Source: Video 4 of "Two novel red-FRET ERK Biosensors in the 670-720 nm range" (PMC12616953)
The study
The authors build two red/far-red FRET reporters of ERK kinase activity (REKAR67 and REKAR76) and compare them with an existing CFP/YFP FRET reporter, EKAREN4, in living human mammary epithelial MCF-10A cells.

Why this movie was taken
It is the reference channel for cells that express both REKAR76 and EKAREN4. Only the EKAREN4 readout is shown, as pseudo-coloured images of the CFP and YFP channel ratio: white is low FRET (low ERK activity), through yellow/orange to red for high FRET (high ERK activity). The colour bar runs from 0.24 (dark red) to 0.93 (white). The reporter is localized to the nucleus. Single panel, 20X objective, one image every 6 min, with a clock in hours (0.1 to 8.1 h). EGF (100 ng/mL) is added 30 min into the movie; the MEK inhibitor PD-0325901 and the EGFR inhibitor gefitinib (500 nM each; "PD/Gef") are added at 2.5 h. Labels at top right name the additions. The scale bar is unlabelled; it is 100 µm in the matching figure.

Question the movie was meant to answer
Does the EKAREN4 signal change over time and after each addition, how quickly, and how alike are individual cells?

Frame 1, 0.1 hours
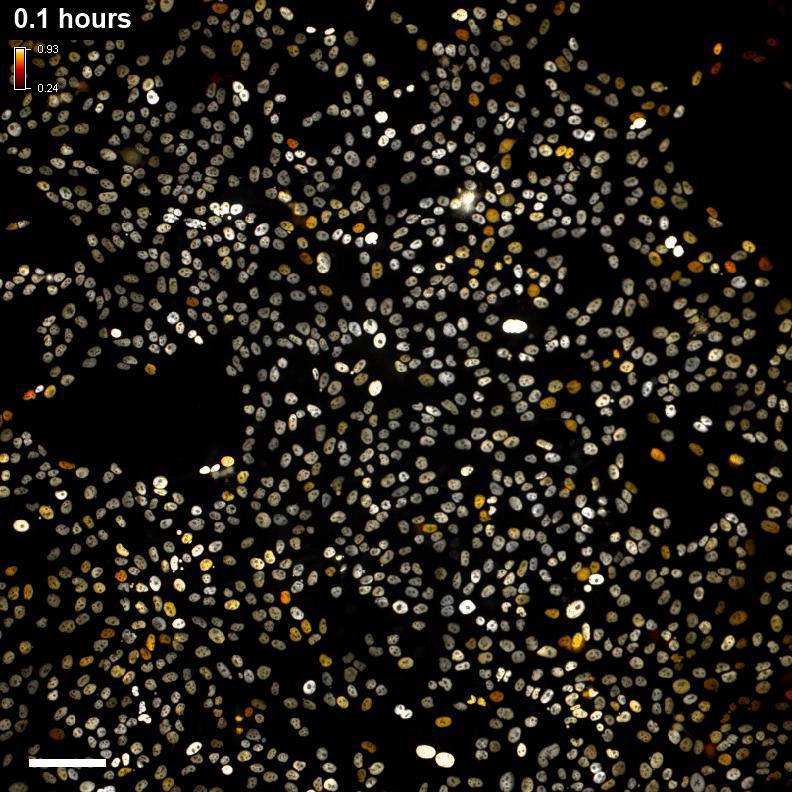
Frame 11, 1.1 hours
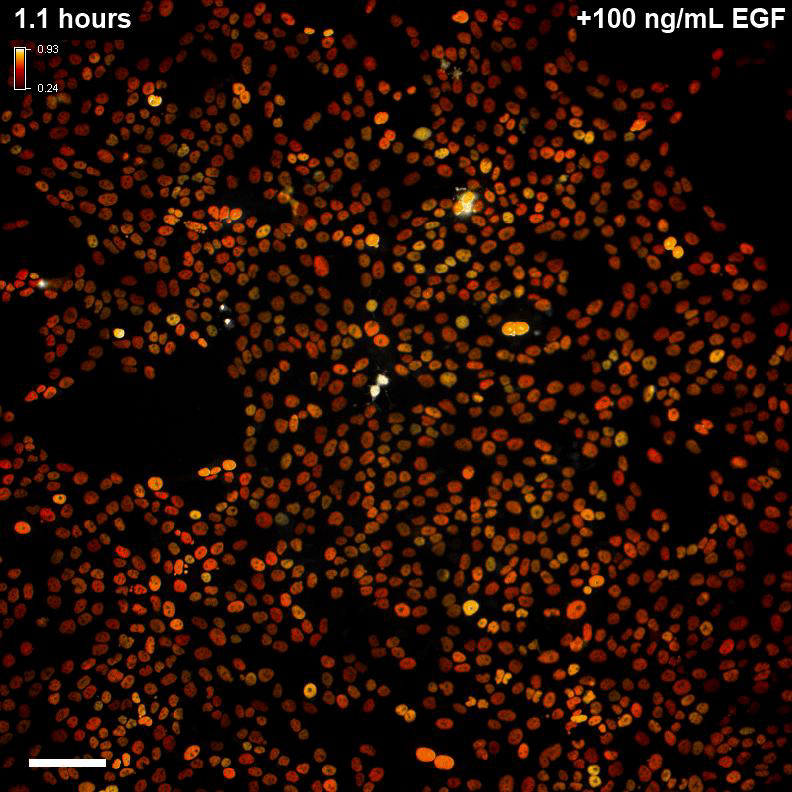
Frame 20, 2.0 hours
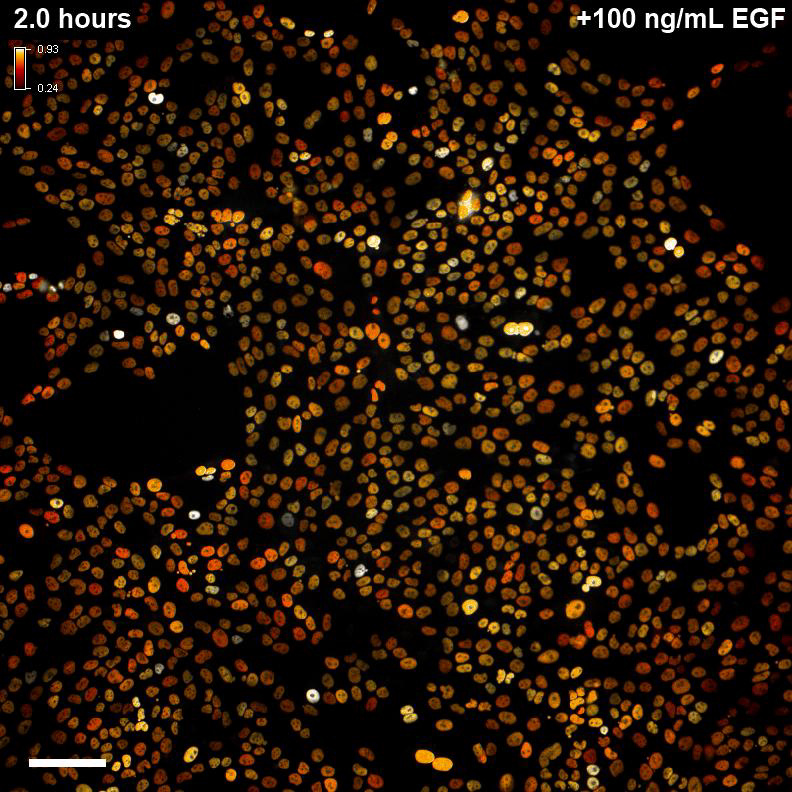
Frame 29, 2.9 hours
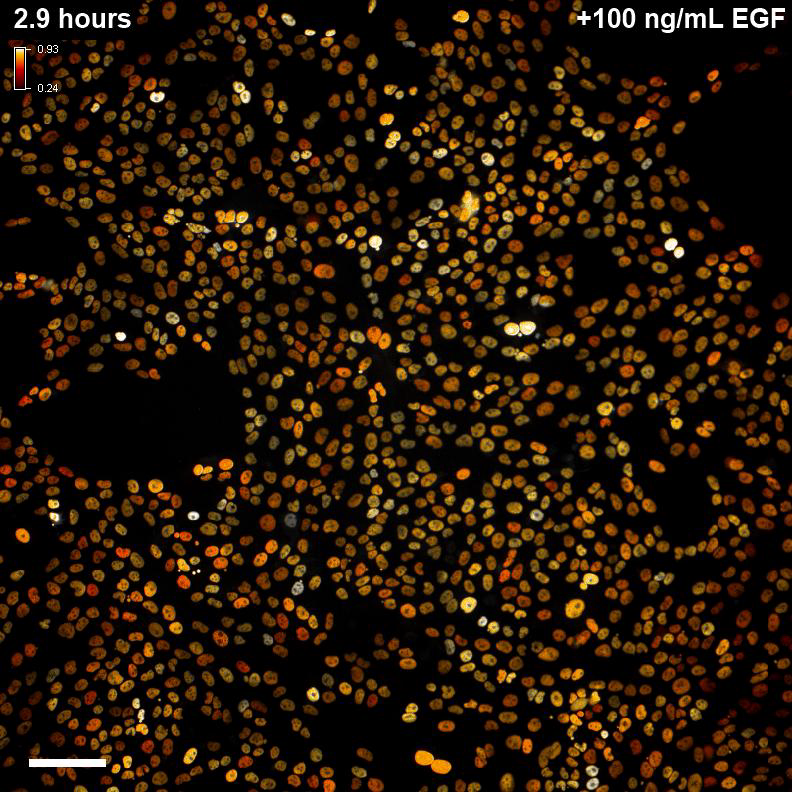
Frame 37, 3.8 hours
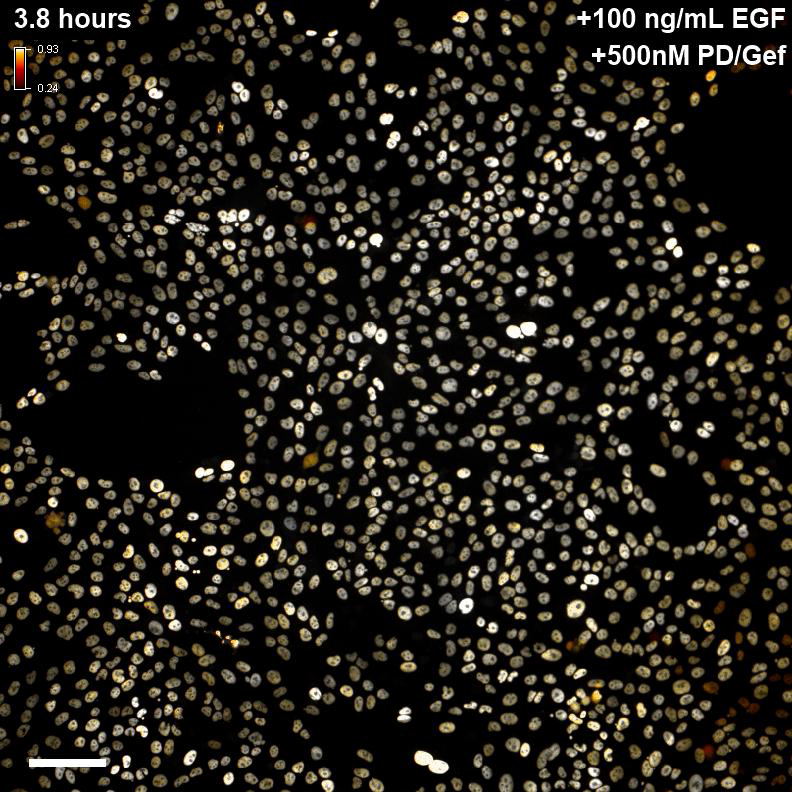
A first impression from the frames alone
A cell rounded under EGF drifts to low FRET for over half an hour, whereas cells rounded under MEK blockade sit intermediate to high. Seen: under EGF this cell is smooth and round by about frames 10-12, becomes pale at frame 14, stays low to frame 20, splits at frame 21 and has high daughters by frame 25. Under PD/Gef, rounded cells are above their silent neighbours until shortly before separation. Mitosis therefore lowers the ratio from an EGF-high state but raises it from a silenced state, and this cell goes lower than expected. Inference: mitosis may uncouple the sensor from ERK and set its own kinase-phosphatase balance. The long round phase could be a delayed mitosis with falling CDK1 or rising phosphatase activity, or a focus effect as the cell lifts.

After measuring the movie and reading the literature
ERK sensor signal falls in mitosis, then returns
In EGF-treated human mammary cells an ERK sensor falls to its resting level during mitosis and rises again in the daughters; the singled-out cell follows this ordinary course at the ordinary rate but stays in mitosis about twice as long as the others counted.

The cell is real and is dividing. Its envelope breaks down at frame 8, two frames after EGF turned the field red; it rounds, goes olive, yellow and white, elongates at frame 20, and its daughters turn red within one 6-minute step at frame 23. The hue index climbs from 0.55 to 0.90 in four frames and reaches 1.0 by frame 16.

It is not an outlier in rate. The cell splitting at frame 14 also goes from 0.55 to 0.90 in four frames, and a third, caught by EGF mid-mitosis, recovers to 0.97. All three of three have high-FRET daughters. In the other EKAREN4 movies 7 of 8 candidate traces become pale, one does not, and only 3 of 8 show high daughters; tracing there is weaker. What sets the target apart is time in mitosis: 72 min against 30-48 min in 17 other cells. The cause of that delay was not tested.

Optics are not the likely explanation. Hue keeps shifting while brightness is nearly flat; REKAR76 turns paler and back in 2 of 2 expressing EGF mitoses, though one change is small; a non-phosphorylatable control stays flat. That control uses other fluorophores, so it does not exclude a CFP/YFP fault. The simplest inference is that ERK output is lost in mitosis despite EGF and returns at exit. Missing tests are pERK staining, a CDK1 inhibitor and raw channels. The target's daughters pale when inhibitor appears, but daughters of the other two cells also pale without it, so this supports ERK only weakly. Loss of ERK signal around mitosis is already reported as 'mitotic erasure' in fish and fly embryos (PMC7615346).

The contrast with inhibitor-treated cells is real but modest: 15 of 15 scored cells sit at 0.79-0.90 shortly before splitting and return to white at anaphase; some daughters later turn orange. REKAR76 is flat in 8 of 10 readable cells and dips in 2. Residual CDK1 phosphorylation of EKAREN4, which the source says is 'nearly' eliminated, is a candidate; a CFP/YFP-specific effect or lower REKAR76 sensitivity fits too.

So the reader's view that mitosis imposes its own sensor state is partly right, while the claim that this cell goes unexpectedly low is explained by its longer stay. Figs 1 and 2 and the supplement text show no division-aligned data; Fig. 3 and the S1 image were not opened. The main value is a caution for reading dividing cells with this sensor.

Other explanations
1. Target is exceptional in FRET: 5-10%. Rate matches the frame-14 cell. Against my reading: its index two frames before the split (1.0) is paler than the 0.90 of the frame-14 cell and 0.86 PD/Gef median at that time, probably because it had 8 more frames to fall; n = 1 and the scale saturates.
2. Focus/rounding artefact: about 10-15%. For: brightness triples (72 to ~200) as index rises. Against: index goes on from 0.90 to 1.0 while brightness is 195-211; rounding under PD/Gef moves hue the other way at first; T/A flat. But the T/A control tests miRFP, not the CFP/YFP optics, and raw channels are unavailable.
3. Cytoplasm-nucleus mixing at NEB: may contribute to the first frame; does not explain ~30 min of gradual change.
4. Population decay after the EGF peak: neighbours pale too (bar scale 0.63 to 0.84), so part of the trend is shared; the target goes beyond them and its daughters return to red.
5. Delayed mitosis with falling CDK1 or rising phosphatase: delay seen in this one cell; cause untested.
6. Phosphatase activity on the sensor rather than ERK loss: not separable here.
7. Daughters' rise as ERK reactivation: plausible under EGF, but a weaker variable rise occurs under PD/Gef (to 0.72), so ERK is not its only source; misregistration, condensed nuclei or another kinase remain open.

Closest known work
PMC7615346 (opened, passages), Wilcockson 2023: 'mitotic erasure' of Erk activity 2-3 min before mitosis and reactivation 5-45 min after, in zebrafish and Drosophila, with P-Erk loss in P-H3-positive cells; also describes Cdk1 off-target response of Erk sensors. Same: signal lost around mitosis with ligand present, returns in daughters. Left as new: a FRET time course inside mitosis in MCF-10A under saturating EGF, falling over ~30 min after NEB in the two cells followed from NEB under EGF, and the smaller rise under PD/Gef.
PMC12616953 (source, opened): no mitosis data found.
PMC12706509 (opened, passages): EKAREN5-gl; no mitotic passage found.
Ponsioen 2021 (EKAREN source): not found in the open search, not read; it may already show mitotic traces.
PMC3926607, PMC7063569: seen in search only.

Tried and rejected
First crop was the wrong cell, corrected in a check. Texture-only list mostly caught non-dividing nuclei. Segmentation timed out twice, one run ran out of memory, a check stopped after one montage. Split detection in other movies gave many false positives, so traces there are selected by eye. First tracing let neighbours dilute small daughters; redone with tighter masks. One duplicate PD/Gef detection (504,216) showed no dip in a check because its trace stayed on a neighbour; it was dropped. One Video 7 T/A cell under PD/Gef wavers 0.86-0.93. No statistical test: three EGF mitoses in the main movie and a saturated white end.

